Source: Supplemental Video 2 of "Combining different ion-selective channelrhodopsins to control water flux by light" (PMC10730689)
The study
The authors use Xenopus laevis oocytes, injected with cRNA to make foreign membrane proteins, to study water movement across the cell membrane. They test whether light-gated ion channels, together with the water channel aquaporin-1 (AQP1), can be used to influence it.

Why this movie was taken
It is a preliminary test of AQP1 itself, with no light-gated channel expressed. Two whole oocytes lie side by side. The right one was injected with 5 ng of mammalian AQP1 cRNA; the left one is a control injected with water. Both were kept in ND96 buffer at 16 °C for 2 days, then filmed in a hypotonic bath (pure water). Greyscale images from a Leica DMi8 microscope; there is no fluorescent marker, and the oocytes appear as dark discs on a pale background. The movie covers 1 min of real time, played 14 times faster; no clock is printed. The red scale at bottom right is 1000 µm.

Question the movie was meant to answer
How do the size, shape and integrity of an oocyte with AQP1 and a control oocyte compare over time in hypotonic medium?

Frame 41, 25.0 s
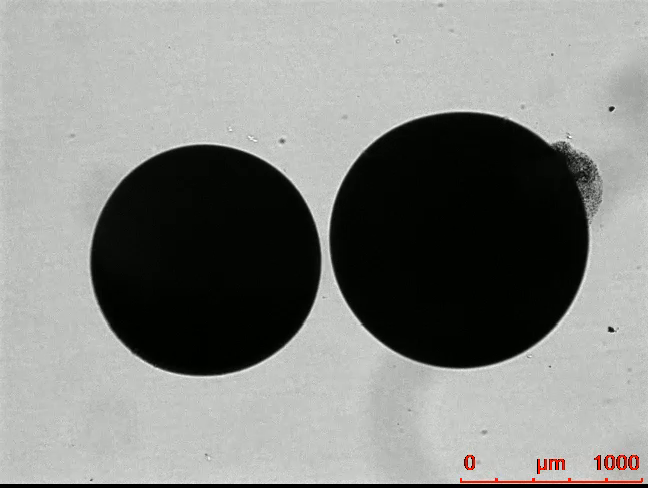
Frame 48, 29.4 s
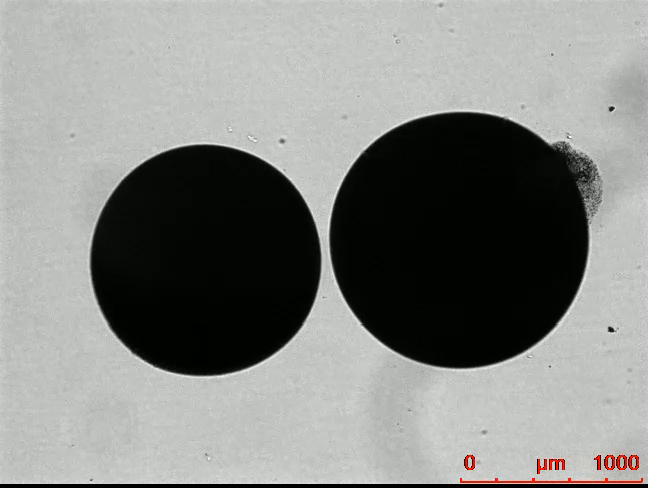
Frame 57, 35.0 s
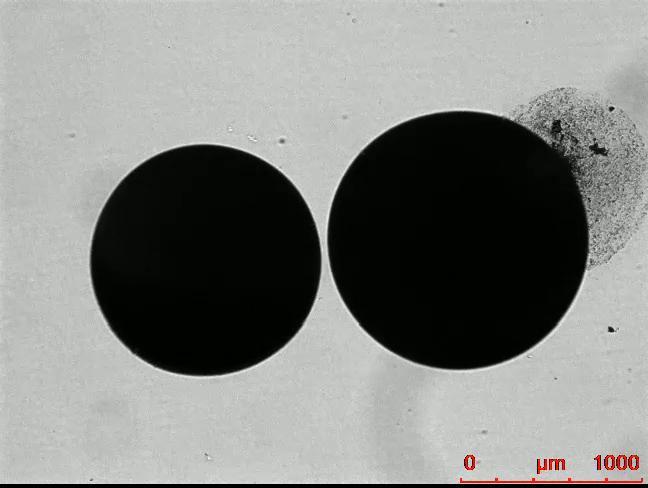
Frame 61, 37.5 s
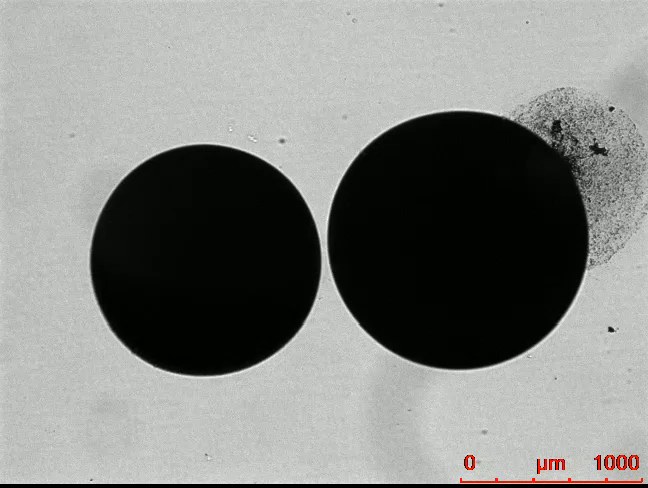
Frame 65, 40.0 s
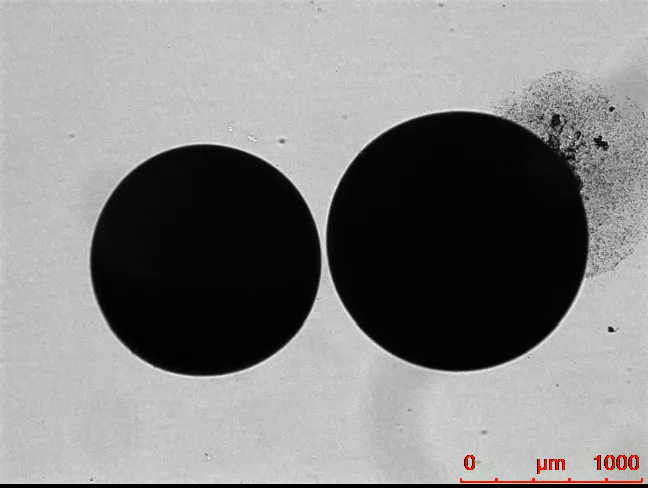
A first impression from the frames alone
The burst oocyte keeps widening for about 20 s while its contents leak out. Seen: after the breach at 25 s the opaque body widens in four successive new pictures (30, 35, 40 and 45 s), by about 20 µm in all, with gains in both width and height. One would expect a burst cell to deflate. Inference: inflow through AQP1 over the whole remaining surface may exceed the escape of viscous yolk through a small hole, so rupture would be a leak superimposed on continuing osmotic swelling rather than the end point. This matters for swelling assays, which often treat rupture as the end. Flattening of a softened cell could widen the silhouette without any gain in volume.

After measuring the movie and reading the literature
A burst frog egg kept widening while leaking
In the one burst frog egg cell filmed, the body kept getting wider for another 20 seconds after it first split and began to leak, more slowly than before, until a second, bigger spill made its outline shrink suddenly, after which it slowly widened again.

A frog oocyte carrying the water channel AQP1 swells in pure water and bursts. The first reader noticed that its body went on widening after the burst. In the one burst cell available, it did, in four of four steps. Whether its volume rose was not measured: there is no side view, isosmotic switch, channel block or punctured control, and none can be run on this movie.

Only one new picture arrives every 5 s, so I measured those alone, fitting the rim away from the plume. From 25 to 45 s the diameter rose from 1411 to 1432 µm, 21 µm in all (20-24 by resampling the rim). Every caliper direction widened, three thresholds agreed, the background held still, and the control gained 2 µm. In the hypertonic movie the same measure falls for both cells.

The time course says more than the gain. Before the breach the cell grew about 10 µm per 5 s. Growth nearly stopped in the interval in which it split (1.6 µm), then resumed at 4-7 µm. Between 45 and 50 s a much larger mass came out and the diameter fell 19 µm; then it crept up by 3 and 4 µm (plume).

I infer that the first tear was a restricted leak and that water entered faster than contents escaped, until a larger tear released the load. A body merely going slack should have widened most when support was lost; instead growth paused at the first breach and the body narrowed at the second. Several things count against certainty. A height loss of about 42 µm, 3%, would cancel the apparent volume gain. The breach side dented while the far side moved outward, so the widening was not uniform. Water uptake by exposed yolk is untested, as is the share passing through AQP1. The interpretation is partly supported.

The source paper reports rupture and attributes it to pressure against the vitelline membrane; the passages read give no size after rupture. Fig 3 scores rupture as an end point and Fig 5 concerns shrinking. The picture in Fig S1b, which shows this experiment, could not be opened; only its caption was read.

The principle is known. CHO cells in hypotonic media can resume swelling after a rupture closes, and lipid vesicles go through swell-burst cycles. What is left as new is one measured AQP1 oocyte that widens while its plume is visible. My nine searches found no such trace, though they reach only open papers. A side view, or an isosmotic switch after the first tear, would decide.

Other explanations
1. Flattening of a softened cell, volume constant or falling (30%). For: a height loss of about 42 of 1411 µm over 25-45 s suffices (arithmetic) and this view cannot exclude it; the body was released in the breach region. Against: the smallest increment is in the breach interval, and the largest loss of contents narrows the body. Slow viscous sag, alone or with inflow, remains possible.
2. Water uptake by exposed yolk or cortex as gel swelling, not limited by the membrane (8%). For: could continue with a torn membrane. No direct evidence for or against; the shrinkage at 50 s fits a loaded shell better (inference).
3. Rotation, drift, threshold, focus or plume in the outline (2%). Against: six of six calipers rise, three thresholds agree, control and background are stable, plume sector excluded, edge width stays 1.6-1.7 px.

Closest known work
Nearest: PMC7750460 (opened, passages): CHO cells in hypotonic media or distilled water; slow ruptures leak contents and cut volume within seconds, and after closure of a rupture volume "can start to increase again" and rupture can repeat. Same: swelling after a rupture, deflation at a large one. Different: small cultured cells, no vitelline envelope or added AQP1, regrowth after closure. Left as new: a measured outline of a whole AQP1 oocyte widening while its plume is visible (n = 1).
PMC4197780 (opened, passages): giant vesicles in hypotonic medium, swell-burst cycles, pores resealing within about 1 s. Same sawtooth logic; different object and time scale.
PMC10730689 (source, opened): same oocyte, rupture only.
PMC5936062, PMC6328568, PMC7339978 (opened by keyword): oocyte work on aquaporins; no size after rupture in the returned passages.
PMC8749175, PMC10040401 (not opened): oocyte swelling assays.
Nine searches found no oocyte study plotting size after rupture; they cover only titles and abstracts of open papers.

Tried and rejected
Ellipse fit at 60 s rejected: plume in the fitted sector (rms 3.9 px); arc-limited circle fits replaced it. Whole opaque area from 45 s on not used as body size because it includes plume or bulge. Edge width as a cue to height: 1.6-1.7 px throughout, no information. Repeated frames tested as independent data: identical values (258.23 px five times), so rejected. Drift and threshold artefacts rejected. Fig S1 could not be viewed.

